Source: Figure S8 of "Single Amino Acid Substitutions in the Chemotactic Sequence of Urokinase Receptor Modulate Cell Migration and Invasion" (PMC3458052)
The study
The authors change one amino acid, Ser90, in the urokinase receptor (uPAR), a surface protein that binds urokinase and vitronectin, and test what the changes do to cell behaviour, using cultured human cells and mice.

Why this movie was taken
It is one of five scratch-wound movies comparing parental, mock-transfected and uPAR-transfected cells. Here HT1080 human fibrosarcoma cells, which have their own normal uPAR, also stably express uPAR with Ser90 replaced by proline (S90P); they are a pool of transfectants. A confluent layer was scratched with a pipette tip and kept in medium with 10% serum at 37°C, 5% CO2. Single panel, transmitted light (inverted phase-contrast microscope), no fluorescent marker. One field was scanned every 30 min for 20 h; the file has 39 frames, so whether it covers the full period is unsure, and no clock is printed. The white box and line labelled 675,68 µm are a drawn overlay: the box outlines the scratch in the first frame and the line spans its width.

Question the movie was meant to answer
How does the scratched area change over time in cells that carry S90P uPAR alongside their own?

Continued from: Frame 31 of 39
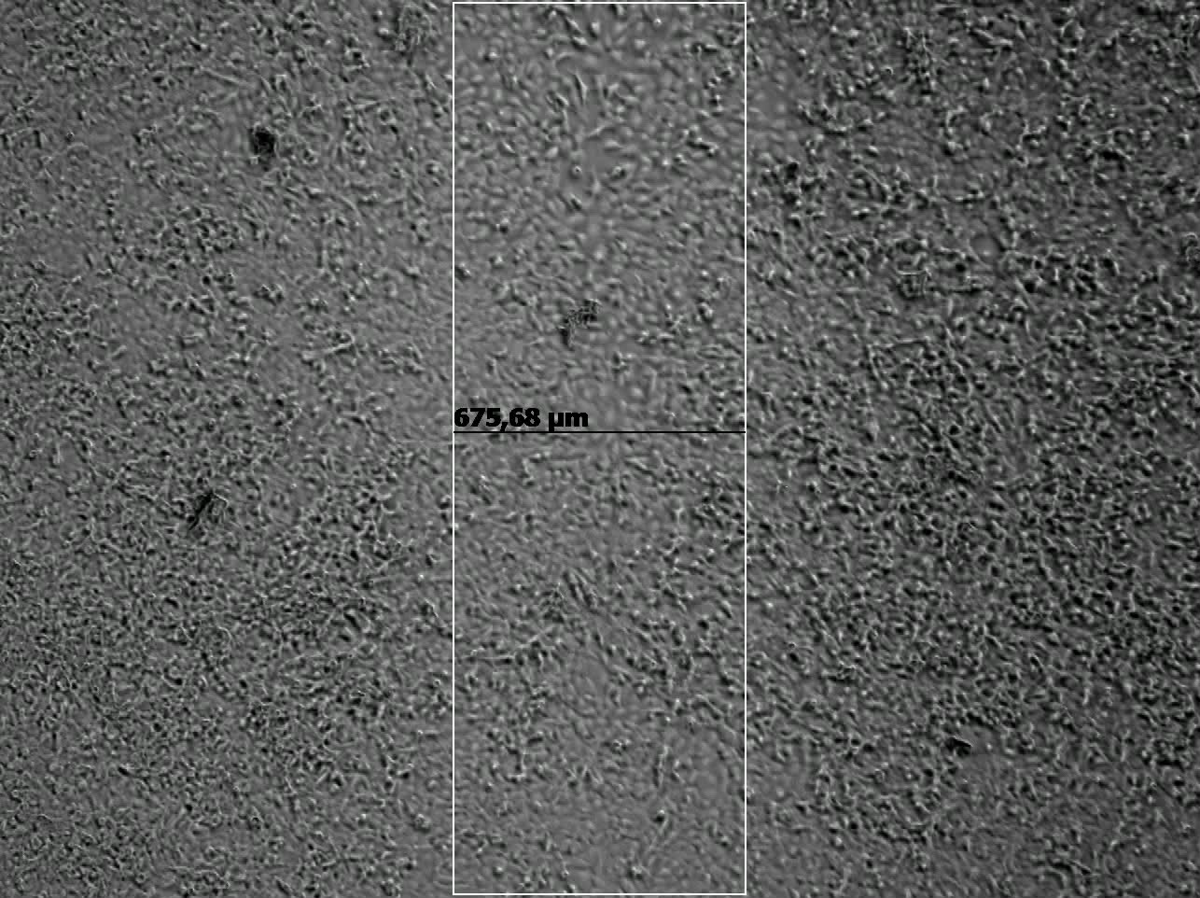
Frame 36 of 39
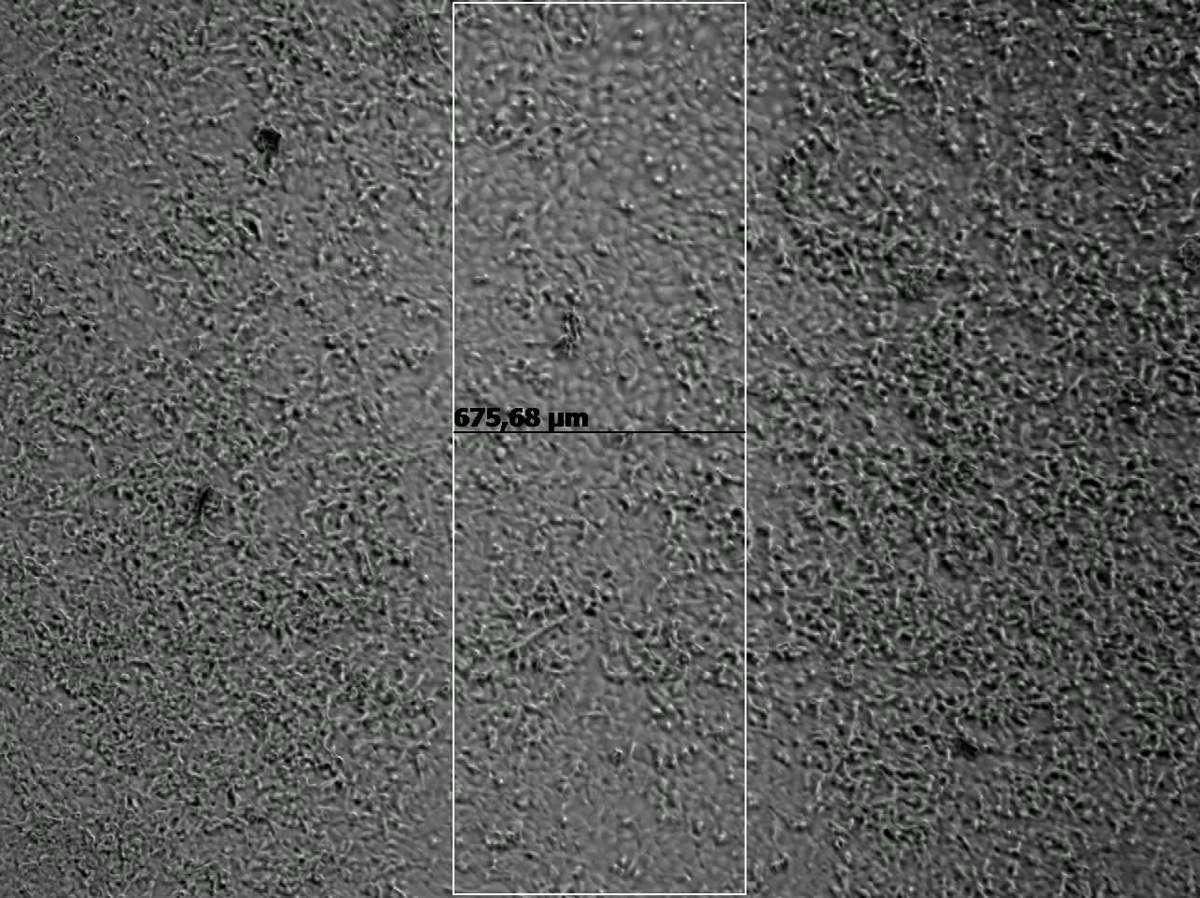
The S90P-expressing cells have moved from closing the wound to remodelling the new layer, about 17.5 h in. The last cell-sized bare spots along the upper seam fill over the first hour or two. The long cells that had pointed into them then bend, shorten and disappear among compact, closely packed neighbours. Losing the free edge probably removes the cue that kept them polarised in one direction.

Motility itself continues: cells change places within the healed band, raised clusters in both flanking sheets rearrange, and the settled clump turns and shifts by about 45 µm, probably pulled by cells around it. Some raised cells also begin to gather within the band's upper part beside the old seam, so crowding starts soon after the gap is lost. With no free space left, this movement brings no net advance.

The band still has lower relief than the sheets, although its upper part is closely tiled, which points to flat cells more than to missing ones. A few bright, rounded cells there could be dividing or loosely attached; division remains unresolved.

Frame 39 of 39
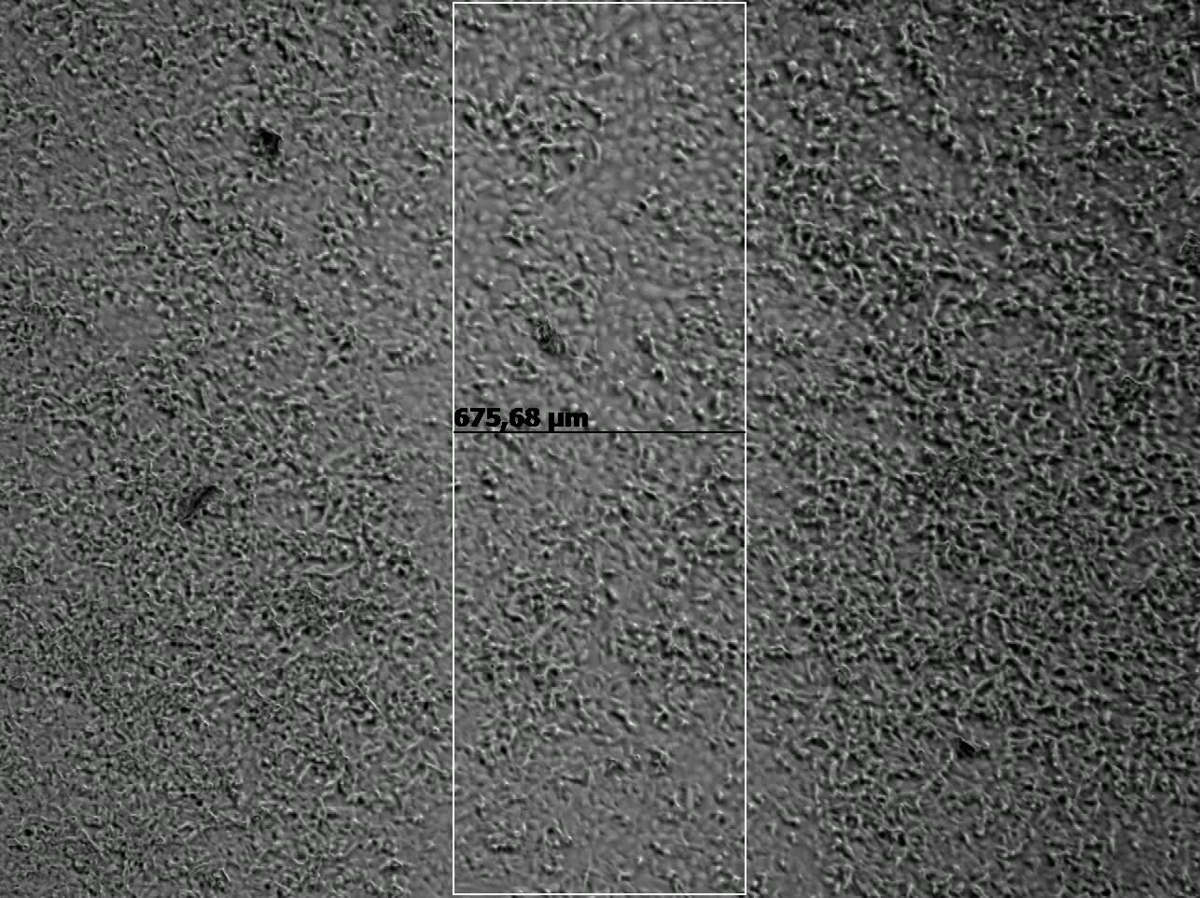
The S90P-expressing cells, about 19 h in, keep the wound fully closed and are now crowding parts of the new layer. The raised cluster in the band's upper part changes little at first, then expands clearly during the last hour, and more raised cells appear around the settled clump and below the midline. Relief rises faster in the band than in the flanking sheets, so the two are becoming alike. An arc of raised cells in one sheet breaks up meanwhile, which suggests that such clusters are temporary, motile gatherings.

Cells are probably squeezing up or partly climbing over neighbours, as transformed fibroblastic cells commonly do. Contact has ended directed advance but does not still the cells, in keeping with HT1080 cells elsewhere continuing forward after meeting each other [PMC6589087]. The clump moves another 50 µm or so and changes shape, fitting continued pulling.

Continued inflow or division could supply the extra cells; neither can be resolved. Cells carrying S90P alongside normal uPAR thus close the gap in about 15 h. By 19 h the parental and mock-transfected fields are also almost closed, so the mutant field differs in pace, not in whether it closes; replicate fields are needed to tell whether S90P causes the difference.

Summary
HT1080 cells refill a scratch by crawling: actin-driven protrusions advance, integrins grip adsorbed matrix and the rear retracts. uPAR can tune this through vitronectin and partner receptors, though no molecule is visible here. Cells expressing S90P alongside their own uPAR enter from both margins within the first half hour and soon advance at about 30 µm per hour per side. The bare strip, marked as 676 µm but averaging about 625 µm between its uneven margins, falls to about 470 µm at 2.5 h, 320 µm at 5 h and 175 µm at 7.5 h. A single cell leaves its front before 2 h and wanders through the gap. The fronts join below the middle by about 10 h, when mean advance is under 20 µm per hour. The upper pocket closes by about 15 h, apart from cell-sized spots that fill by 17.5 h. Early, steady entry and elongated cells pointing into the gap favour migration as the main driver; division may contribute but is unresolved. Cells keep rearranging through 19 h, forming raised clusters in the healed band.

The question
The scratched area shrinks continuously from both sides and closes completely. Relative to its mean starting width, about 74% remains at 2.5 h (frame 6), 51% at 5 h (frame 11), 29% at 7.5 h (frame 16) and 13% at 10 h (frame 21). Closure is essentially complete by 15 h (frame 31) and persists at 19 h (frame 39). Times assume 30 min per frame, and widths depend slightly on where the ragged edge is drawn. The movie answers the stated question clearly for this field.

Measured the same way, the companion fields retain more bare area at 10 h: about 19% with added normal uPAR, 31–32% in parental and mock-transfected cells, and 39% with S90E, against 14% here. At 15 h about 2%, 9–10% and 22% remain, against none. This field therefore closes fastest, normal uPAR next and S90E slowest. That agrees with a review stating that S90P enhances and S90E inactivates uPAR [PMC9045800], although the review cites this same study. One field per condition, unequal starting widths and unknown cell density mean that the mutation is not shown to be the cause.

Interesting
First, the lower part joins by about 10 h, the upper about 5 h later. The lower fronts were already faster at the start, about 37 against 30 µm per hour per side over the first 2.5 h. Local cell density or adsorbed matrix could set front speed. The difference is clear, the cause a guess. Nuclear labelling with front tracking, on uniformly vitronectin-coated dishes, would test both.

Second, the upper fronts slow gradually, from about 30 to 17 µm per hour per side by 12.5 h, before touching, yet the last pockets close at roughly 20–25 µm per hour per side. Cells may respond to local geometry, entering a pocket from several sides. Confidence is moderate, because ragged edges blur the rates. Gaps of defined shape and width, with and without a division blocker, would separate geometry from cell supply.

Third, after closure, raised clusters form and disperse while a settled clump is displaced by tens of micrometres. Crowded cells may climb over neighbours and pull on the clump; HT1080 cells elsewhere keep moving forward after meeting each other [PMC6589087], so weak contact inhibition would fit. The movement is clear, the mechanism uncertain. Confocal imaging of mosaic-labelled cells would show overlap and division; myosin inhibition would test pulling.

